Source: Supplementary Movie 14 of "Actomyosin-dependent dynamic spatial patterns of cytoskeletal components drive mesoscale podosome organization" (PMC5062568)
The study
The authors film fluorescently tagged cytoskeletal proteins in human monocyte-derived dendritic cells to study podosomes, micron-sized adhesive structures grouped in clusters on the cell underside. A podosome has a dense F-actin core surrounded by integrins and adaptor proteins such as talin and vinculin.

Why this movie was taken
It examines the adaptor talin. An untreated cell expressing talin-GFP sits in a glass-bottom dish at 37°C, imaged by confocal microscopy every 15 s; the printed clock runs from 0 to 21 min. Right: talin-GFP fluorescence (grey, brighter means more signal), shown as a 10-frame moving average. Left: the same series filtered to remove immobile signal, overlaid with arrows from time-window image correlation analysis (twSTICS), each map computed over 10 frames (2.5 min). Arrows give the direction of any measured displacement; size and colour give speed, from blue (0.00 µm/min) to dark red (0.20 µm/min). The meaning of white arrows is not stated. Scale bar 10 µm.

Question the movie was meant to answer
How does the talin signal behave over time within the podosome cluster and elsewhere in the cell, and do the measured vectors show any organisation in direction or speed?

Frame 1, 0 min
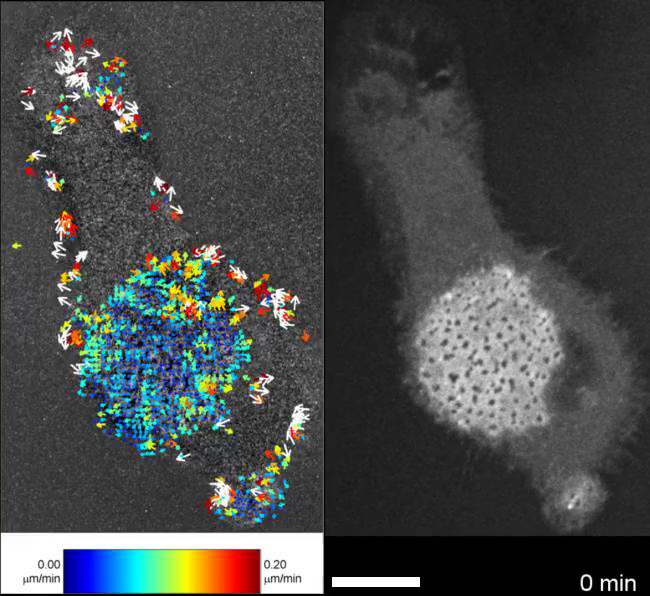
This dendritic cell grips the glass through one large podosome cluster, where talin links integrins to the actin network around each podosome core. In other work, cytosolic talin is largely autoinhibited; once activated, it binds integrin tails and F-actin and recruits vinculin, helped by tension, although relief of autoinhibition alone can suffice (PMC7039207). The cores push down on the membrane by actin polymerisation. Filaments radiating from them position vinculin and zyxin in dendritic cells, but apparently not talin (PMC6858452). The experiment asks whether talin travels directionally with that actin or stays comparatively fixed to the integrins.

The cluster is already mature: talin-GFP forms a nearly continuous bright sheet about 16 µm across, punctured by roughly 120 dark spots where the dense cores exclude it. The protrusion and most of the cell body carry only a dim, diffuse signal, probably mostly unbound talin. The knob at the cell's opposite end is the exception: talin fills it as a broad disc around a bright bar between two dark spots.

Over this first 2.5 min window, talin within the cluster gives mostly slow vectors, largely below 0.1 µm/min, with faster patches near the margin facing the protrusion and a few inside. Neighbouring arrows sometimes agree, but no direction is shared across the cluster. The fast and white arrows lie mainly along the cell edge and at the protrusion tip, where membrane movement could itself shift the signal.

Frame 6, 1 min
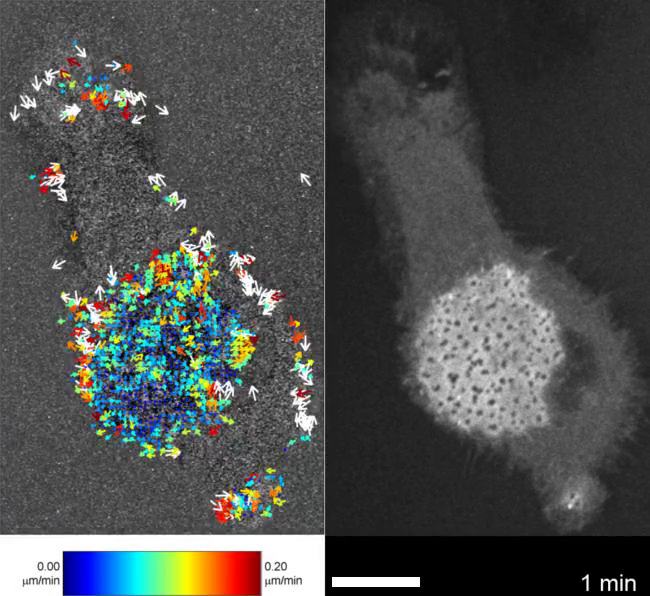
The podosome cluster holds its architecture over this minute: the bright talin field, its outline and the pattern of dark core holes look almost unchanged. Talin therefore stays concentrated around the cores, although individual molecules may still be swapping. In other work, podosome adaptors exchange with the cytosol within seconds to minutes, and exchange in place need not produce any net displacement.

Within the cluster, talin vectors remain mostly slow and locally mixed in direction. The faster patches have shifted toward the rim, along the margin nearest the cell edge and beside the dim region next to the cluster, where one patch persists across successive maps. Peripheral podosomes may be less constrained by neighbours, but the steep talin boundary could also inflate these vectors, and overlapping windows make some persistence expected.

The protrusion's shaft still gives almost no vectors away from its edges, consistent with largely diffuse, unbound talin. Edge arrows keep changing direction, showing no sustained talin flow there.

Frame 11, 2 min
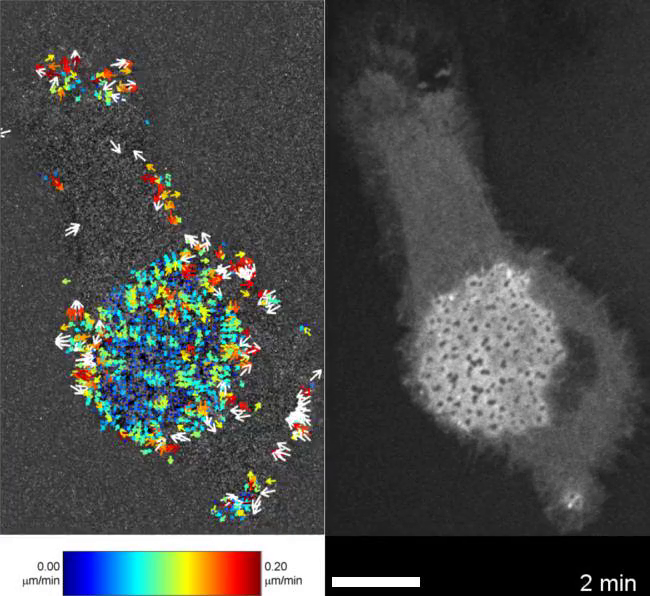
Talin stays concentrated in the adhesive ring regions of the podosome cluster, and the motion measured there remains slow and local. The core pattern and the cluster outline barely change. At speeds mostly below 0.1 µm/min, talin signal would shift by less than about 0.25 µm over one window, well short of the roughly micron spacing between cores. This fits small deformations around each podosome better than transport across the cluster. One podosome gaining talin as its neighbour loses it could also give such vectors, because this kind of analysis registers signal that passes between fixed structures (PMC11987581).

The faster patch at the margin facing the protrusion fades, and another appears slightly inside it, while the patch beside the dim region weakens. Because these maps share about half their frames, such turnover suggests brief local fluctuations, perhaps from changing actomyosin tension, though noise could contribute. Neighbouring vectors still agree only over short distances.

At the cell's opposite end, the knob is losing adhesion area: its broad talin-bright disc dims and contracts toward the compact bar between two dark spots, which persists and may join a small pair of podosomes. The knob's vectors change direction between maps, so they do not describe this loss as a steady flow.

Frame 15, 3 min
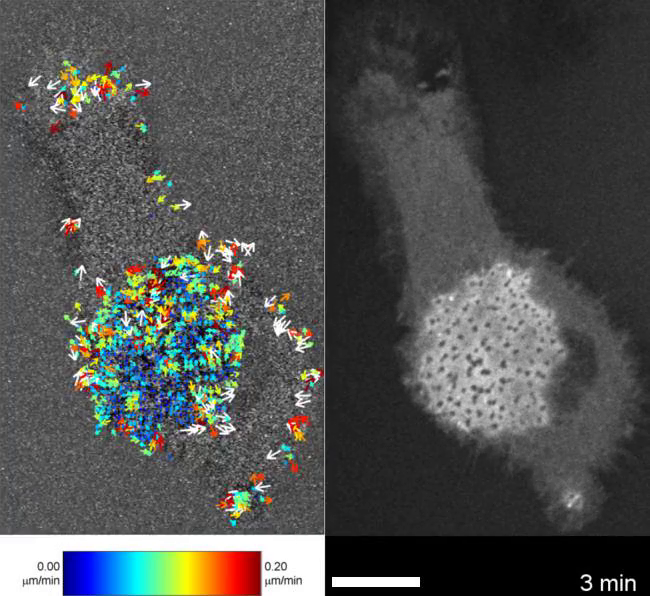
Talin in the podosome cluster becomes more unevenly mobile over this minute, although the adhesion itself stays put. Faster vectors now spread inward from the margin through much of the half facing the protrusion, with a few white arrows inside the cluster, while talin in the opposite half stays mostly slow. The fast vectors point in mixed directions, so talin is not streaming toward the protrusion. Locally changing actomyosin pull on the adaptor-rich regions could produce this, as could uneven talin binding and release, and the shared frames between maps make it too early to call the difference lasting.

A second fast patch forms at the corner bordering the dim region, where arrows point in conflicting directions before several face outward. The core holes and talin boundary there barely move, so this is local agitation at most, not cluster expansion. Along the cell edge beyond the dim region, many arrows point inward, but the outline shows no clear retraction.

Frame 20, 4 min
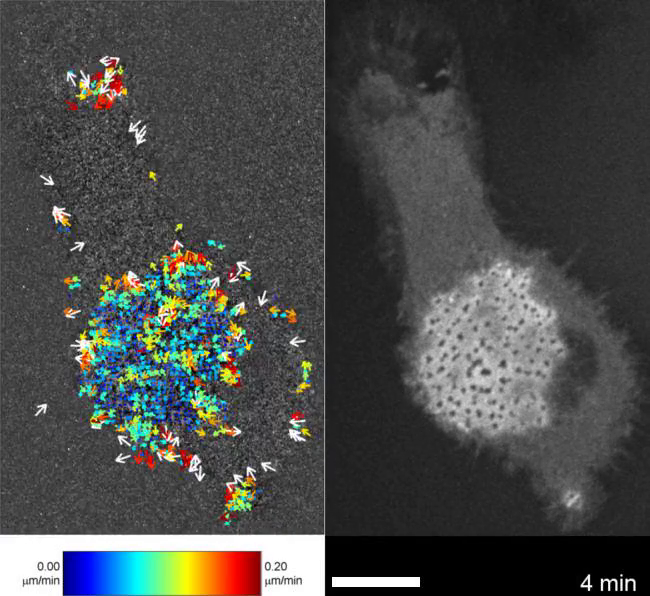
Talin in the podosome cluster settles back to mostly slow, locally disordered movement, so the faster half facing the protrusion was a passing state rather than a lasting polarity. Only small fast patches remain there, one at the margin and one deeper inside, and slow vectors again fill much of the area between them. The agitated corner beside the dim region also quiets, without the cluster having expanded there. Such waxing and waning could come from short-lived changes in actomyosin pull on talin, though noise in the maps could produce some of it.

Fast vectors now gather at the margin on the knob side, where several point outward but others disagree. Talin's boundary barely moves there, so movement of the nearby cell edge is as likely as adhesion remodelling.

Most cores keep their places, but remodelling is visible in patches. A few near the centre sit closer together around larger dark spots. At the base of the lobe facing the protrusion, and near the knob-side end of the dim region, talin is dimmer with few clear cores, perhaps where podosomes are disassembling. The knob keeps its compact bar with little of the bright disc around it. The protrusion shaft still shows no sustained talin flow.

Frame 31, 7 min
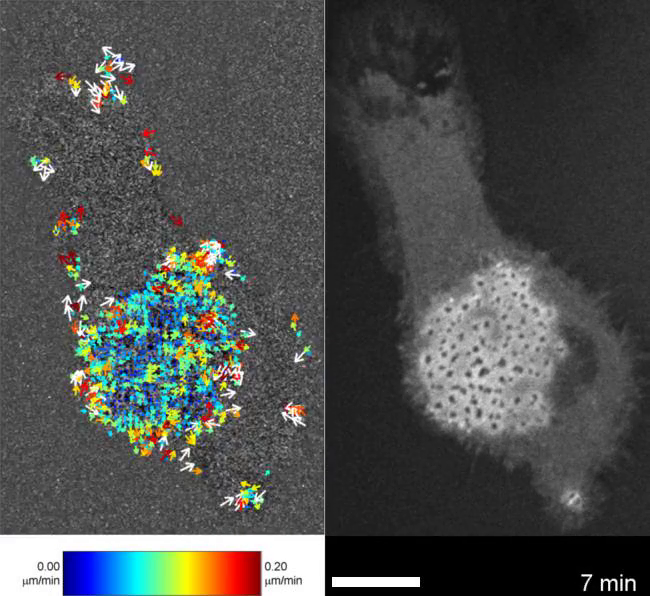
Talin in the podosome cluster passes through a burst of faster, more locally aligned movement, then returns to mostly slow, mixed motion. Fast vectors spread over the centre and the half away from the protrusion from about 5.5 min. At 6 min they are still widespread, and the mean speed has risen to about 0.10 µm/min from about 0.07. The fastest vectors then contract onto a compact patch over the closely spaced, irregular cores near the centre, clear until almost 7 min and largely faded by the end of the interval. Neighbouring cores there may be shifting or partly merging, dragging the talin between them. The cluster as a whole creeps toward the protrusion at only about 0.02 µm/min, so a shift of the cell or stage explains little of the rise.

In the half facing the protrusion, the dimmer patch with few distinct cores is now clearly outlined, and a second such patch persists near the knob-side end of the dim region, perhaps both sites of local podosome disassembly. Talin otherwise stays concentrated in the cluster.

At the protrusion tip, the talin-poor gaps have widened, suggesting that membrane is thinning, withdrawing or lifting from the focal plane. Such reshaping could produce the tip's disordered vectors without directed talin transport.

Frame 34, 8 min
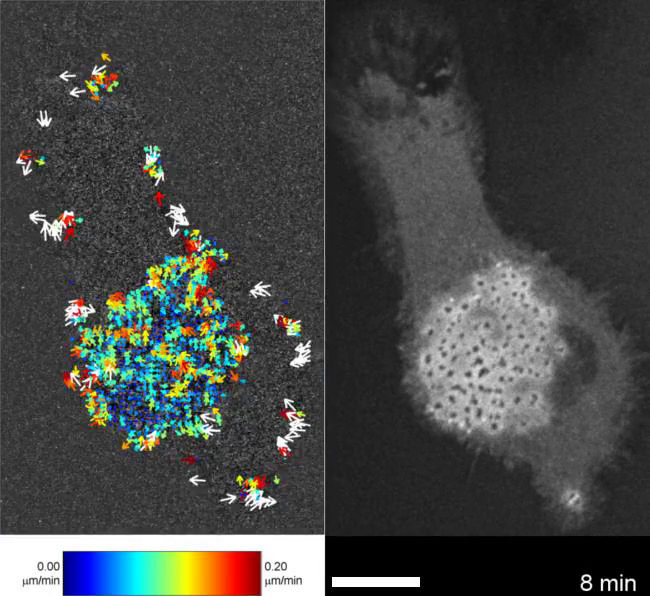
Talin stays anchored in the podosome cluster, and its measured motion is still slow and locally mixed. The cores and the talin boundary hold their places, while the fast vectors along the margin beside the dim region thin out. A small, faster patch appears among the closely spaced cores near the centre and is weaker by 8 min. This again looks more like local jostling, perhaps from uneven actomyosin pull, than transport across the cluster.

The blurred patch in the half facing the protrusion persists without distinct cores refilling it. That supports local podosome loss, though a slight lift of the membrane remains possible.

Beyond the dim region, arrows along the cell edge become more numerous, and one group keeps pointing broadly inward across successive maps. The edge may be ruffling or beginning to draw in, but the outline barely moves and the maps share frames, so inward talin flow is not established. Vectors at the knob quicken but disagree in direction, while its talin focus stays put.

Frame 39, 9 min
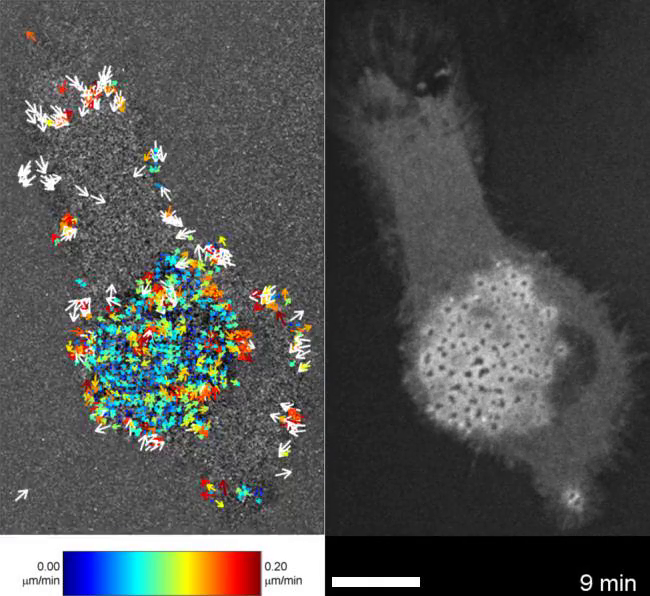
Talin at the protrusion tip now moves mainly back toward the cell body, the clearest shared direction so far outside the cluster. The inward arrows build up over several maps, and the bright structures at the tip drift the same way at about 0.04 µm/min, while the outermost tip stays dim and frayed. This fits a tip that is starting to withdraw or thin and carries talin with it, although the shaft shows no matching flow.

The podosome cluster keeps its place but loses dense talin at its margins. Between the lobe facing the protrusion and the free cell edge, the bright sheet draws back by up to about 0.8 µm and opens a shallow notch, and the patch at the knob-side end of the dim region pales further. Podosomes there may be disassembling, or the membrane may be lifting slightly. Slow, mixed vectors still dominate. Faster movement appears as a band through the half nearer the knob and as a patch at the margin beside the dim region, where arrows disagree in direction; loss of talin could disturb the signal there without transporting it.

Along the cell edge beyond the dim region, arrows lose their common inward direction although the outline draws in by about 0.3 µm, so the arrows are an unreliable guide to that retraction. Vectors over the knob slow while its central talin persists. A white arrow outside the cell shows that isolated vectors can be noise.

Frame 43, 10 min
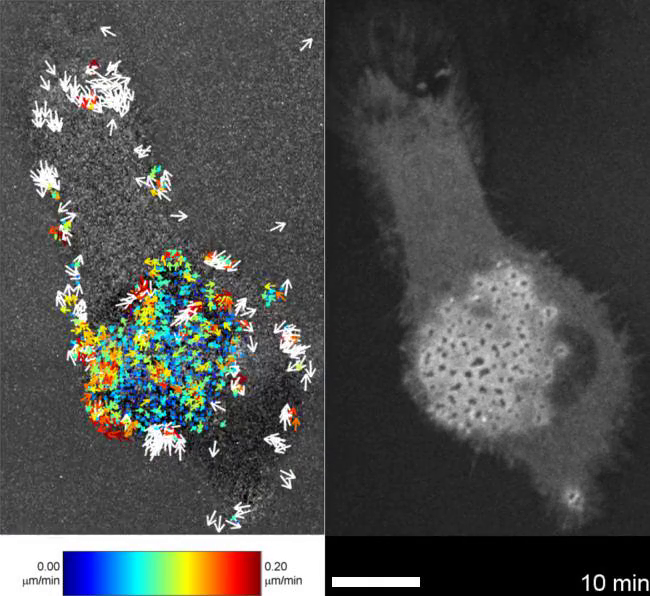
Talin in the podosome cluster thins at its margins while faster movement concentrates at the rim. The fast band in the half nearer the knob breaks up, and a strip of fast vectors builds over successive maps along the margin opposite the dim region. At the knob-side margin toward the free cell edge, a tight group of white arrows comes to point mainly into the cluster, beside several compact bright talin foci that now stand out between the cores. These may be small adhesions under local strain from actomyosin.

The notch between the lobe facing the protrusion and the free edge deepens as talin there dims, and the patch near the knob-side end of the dim region stays pale with few clear cores. The dark cores across the cluster also become fainter. Local podosome turnover could explain the patches; a slight lift of the membrane or change of focus could weaken the cores everywhere.

At the border with the dim region, talin outlines two small rings with dark centres more clearly than before. These are probably individual podosomes becoming isolated as talin thins around them.

At the protrusion tip, some vectors still point toward the cell body, but a dense group is now mixed, so the inward talin movement is less uniform.

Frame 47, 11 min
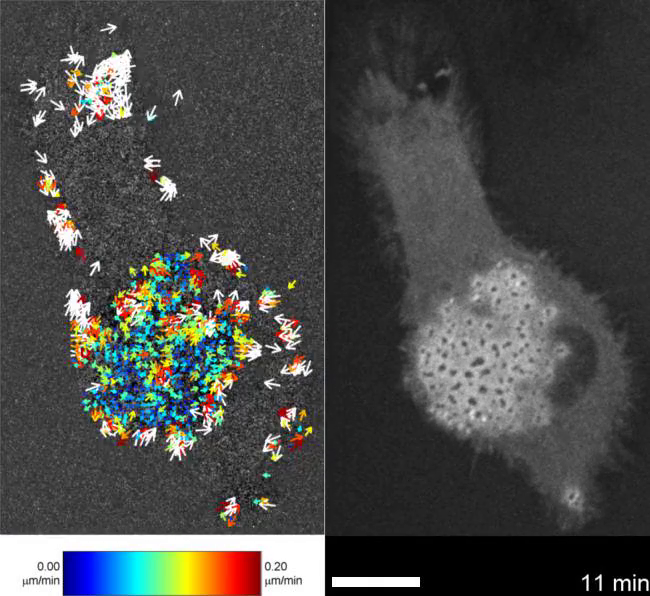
Talin in the podosome cluster shifts where it moves faster, but the adhesion stays put. The fast strip along the margin opposite the dim region weakens, leaving slow, mixed vectors in much of the knob-side half. Faster movement now lies in scattered patches across the half facing the protrusion, at the notch beside the lobe, and along the margin beside the dim region, where one group points outward and others disagree. This relocation within about a minute argues against a lasting fast rim. It fits uneven, short-lived actomyosin pull on talin, though the cores keep growing fainter, and a weaker pattern makes noisy vectors more likely.

The inward-pointing group at the knob-side margin splits into smaller groups, so it gives no evidence of sustained cluster retraction. The two talin rings bordering the dim region remain distinct, each with a dark centre, which supports reading them as single podosomes left at the edge as talin thins around them.

At the protrusion tip, talin vectors crowd beside the talin-poor gap and conflict in direction, favouring local membrane reshaping over steady inward flow. In the knob, a bright talin bar still lies between two dark spots, one now larger than the other, so it may be a pair of podosomes sharing a ring wall.

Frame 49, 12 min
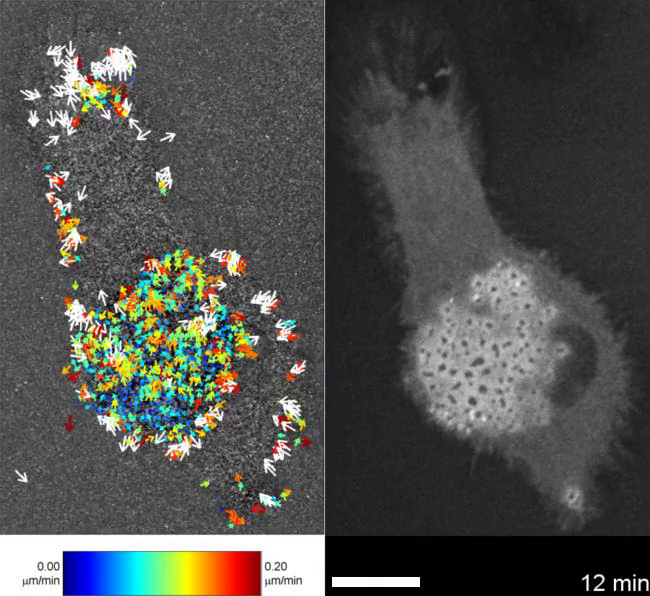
Talin in the podosome cluster registers more movement without leaving its adhesions. Intermediate speeds, around 0.1 µm/min, spread from the half facing the protrusion through the centre, while slow vectors shrink mainly to the knob-side part. Directions still agree only over short distances. At the same moment, the core pattern, the knob and the protrusion tip all begin to shift toward the protrusion at about 0.03–0.04 µm/min. Separate sites would not start together if each were pulled locally, so a small movement of the whole cell or stage contributes. Uncoordinated tugs on talin around podosomes, probably from fluctuating actomyosin tension, could add the mixed directions, and the faint cores leave room for noise.

One fast group of talin vectors persists across these maps just inside the corner near the dim region, with mixed directions. The talin there is less uniform than in the cluster interior, so local podosome turnover or membrane movement could sustain it. The outward-pointing group at the nearby margin thins, without expansion of the cluster.

At the protrusion tip, the crowded vectors separate into two groups that disagree in direction, which further weakens the case for steady inward flow. The knob's central talin stays in place within the knob.

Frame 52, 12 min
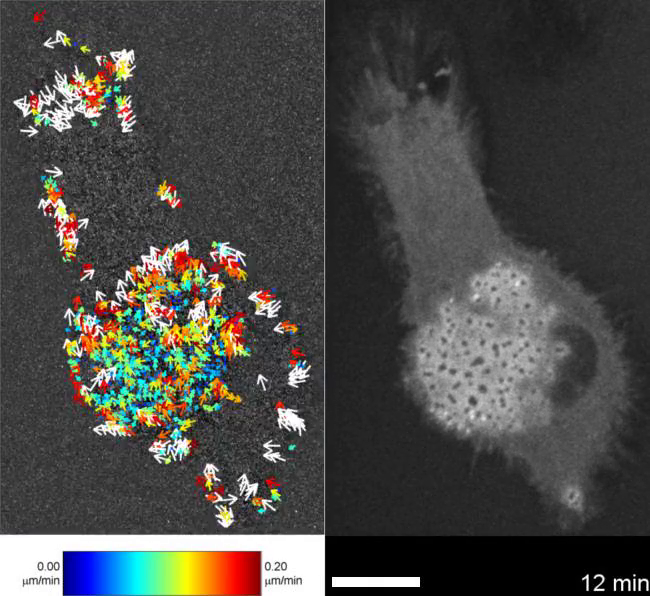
Talin in the podosome cluster now moves fastest around the lobe facing the protrusion, while the mean speed climbs to about 0.12 µm/min. Over successive maps, fast vectors gather along that lobe's outer margin, many pointing outward. A second fast group forms at the lobe's base, where directions conflict. There a paler band with few distinct cores partly separates the lobe from the rest of the cluster. Talin may be rearranging along it as podosomes turn over, and a bright-to-dim boundary also makes small movements easier to register.

The outward margin arrows are not evidence of expansion. The core pattern, the knob and the protrusion tip keep drifting together toward the protrusion at about 0.03–0.04 µm/min, which fits a slight shift of the whole cell or stage. That drift is only about a third of the mean vector speed, so something else adds the rest. Uneven actomyosin pull is plausible, but the dark cores are now faint, and weak contrast would also scatter the vectors.

Along the cell edge beyond the dim region, many arrows lean sideways toward the cluster as the outline slowly draws in. The slowest talin, previously in the knob-side part, gives way to slightly faster vectors. Arrows at the protrusion tip and knob still disagree.

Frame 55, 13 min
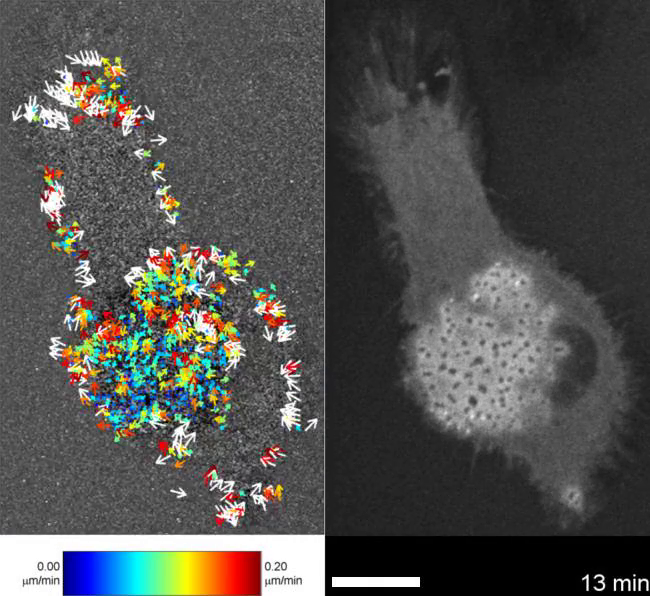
Talin in the podosome cluster reaches the end of a burst of faster movement and begins to slow, most clearly in the knob-side half. Early in the interval, fast vectors spread through the lobe facing the protrusion, its base and the margin beside the dim region, many pointing toward the protrusion. They then break up into smaller patches, and slow vectors refill part of the knob-side half. The cluster and knob still drift toward the protrusion at about 0.01–0.03 µm/min, so part of the shared direction comes from a small whole-cell or stage shift that has not yet ended. Local recoil as actomyosin tension changes could add to it, without moving talin to a new site.

The most persistent fast group, at the lobe's base, contracts to a compact patch with mixed directions. It lies near the paler band with few distinct cores, which keeps local podosome turnover plausible. Across the cluster the cores remain faint, so some scatter in the vectors may be noise.

Arrows beyond the dim region lose much of their common direction although the cell edge there stays drawn in. At the protrusion tip, a row of outer arrows points obliquely back toward the cell, but neighbours disagree and the outline does not visibly withdraw.

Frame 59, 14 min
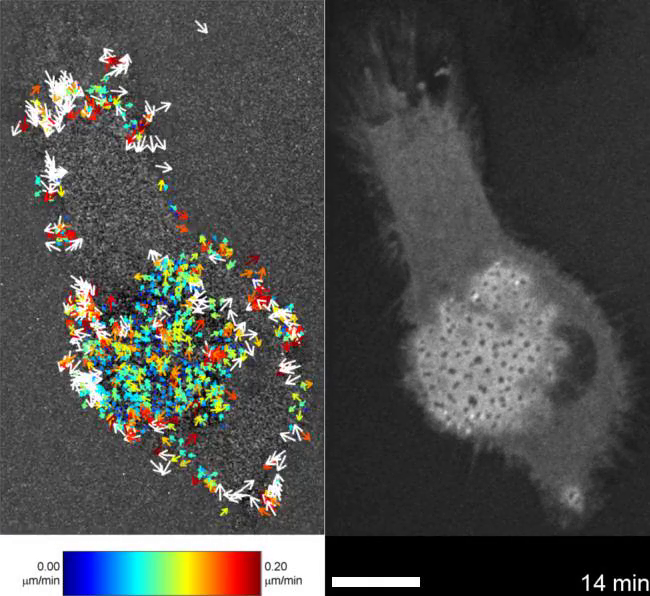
Talin in the podosome cluster loses its most persistent fast site, the base of the lobe facing the protrusion, while the adhesion there stays in place. That group points mostly toward the protrusion early in the interval, then thins, and the lobe's outer margin quiets with it. The common drift of the cluster and knob toward the protrusion also stops almost completely near 14 min, so the end of a small whole-cell or stage shift probably helped to quiet these aligned vectors. The neighbouring paler band with few distinct cores looks much the same throughout; the fast movement has therefore ended without visible podosome loss or refilling, which weakens the link between the two.

Elsewhere, talin does not settle: the cluster's mean speed stays near 0.10 µm/min. A fast patch briefly appears between the centre and the dim region, then shrinks. The slowest talin on the knob side gives way to slow-to-intermediate vectors, still with only local agreement. Cores there and along the margin opposite the dim region have grown fainter, so temporary changes in actomyosin pull and noise are hard to separate.

Along that opposite margin, outward arrows become mixed as they gather into two groups. The talin boundary moves little, so this fits edge ruffling or local strain better than cluster spreading.

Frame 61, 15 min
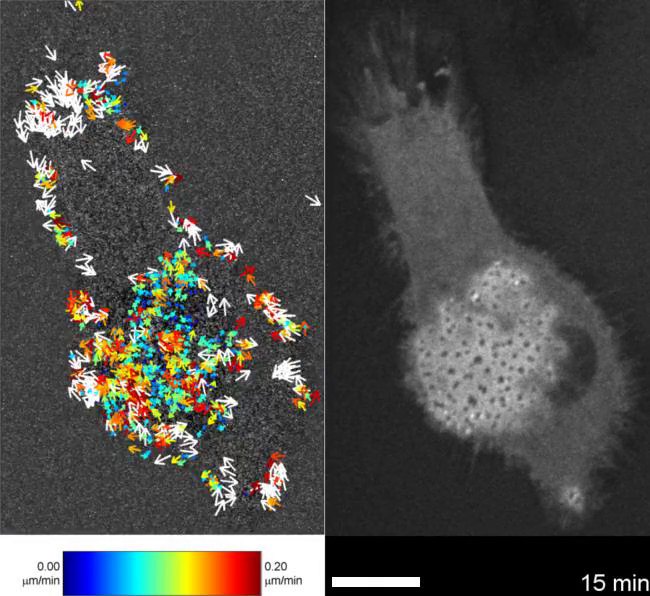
Talin on the knob side of the podosome cluster speeds up again, while most of the lobe facing the protrusion stays slow. Slow vectors first dominate much of the interior, with fast ones mainly along the margins. Fast vectors then appear across the knob-side half, especially toward the free cell edge, with a compact patch near the centre. Several neighbours in this half point toward the free edge and protrusion, but others disagree, so talin has no common flow.

The core pattern and the knob resume a slight drift in the same direction, about 0.03–0.04 µm/min, so a small whole-cell or stage shift explains part of this lean. Uneven actomyosin pull may add local strain. The cores are now about as faint as at any point so far and talin in the cluster is at its dimmest, while the protrusion shaft is slightly brighter. Talin may have passed from adhesions to the cytosol, or the focal plane may have risen; in either case, weak core contrast makes fast, scattered vectors harder to trust.

The faster half lies opposite the one at 3 min, which argues against a fixed polarity. At the protrusion tip, fast talin vectors become denser and many point back toward the cell body, but the outline does not withdraw.

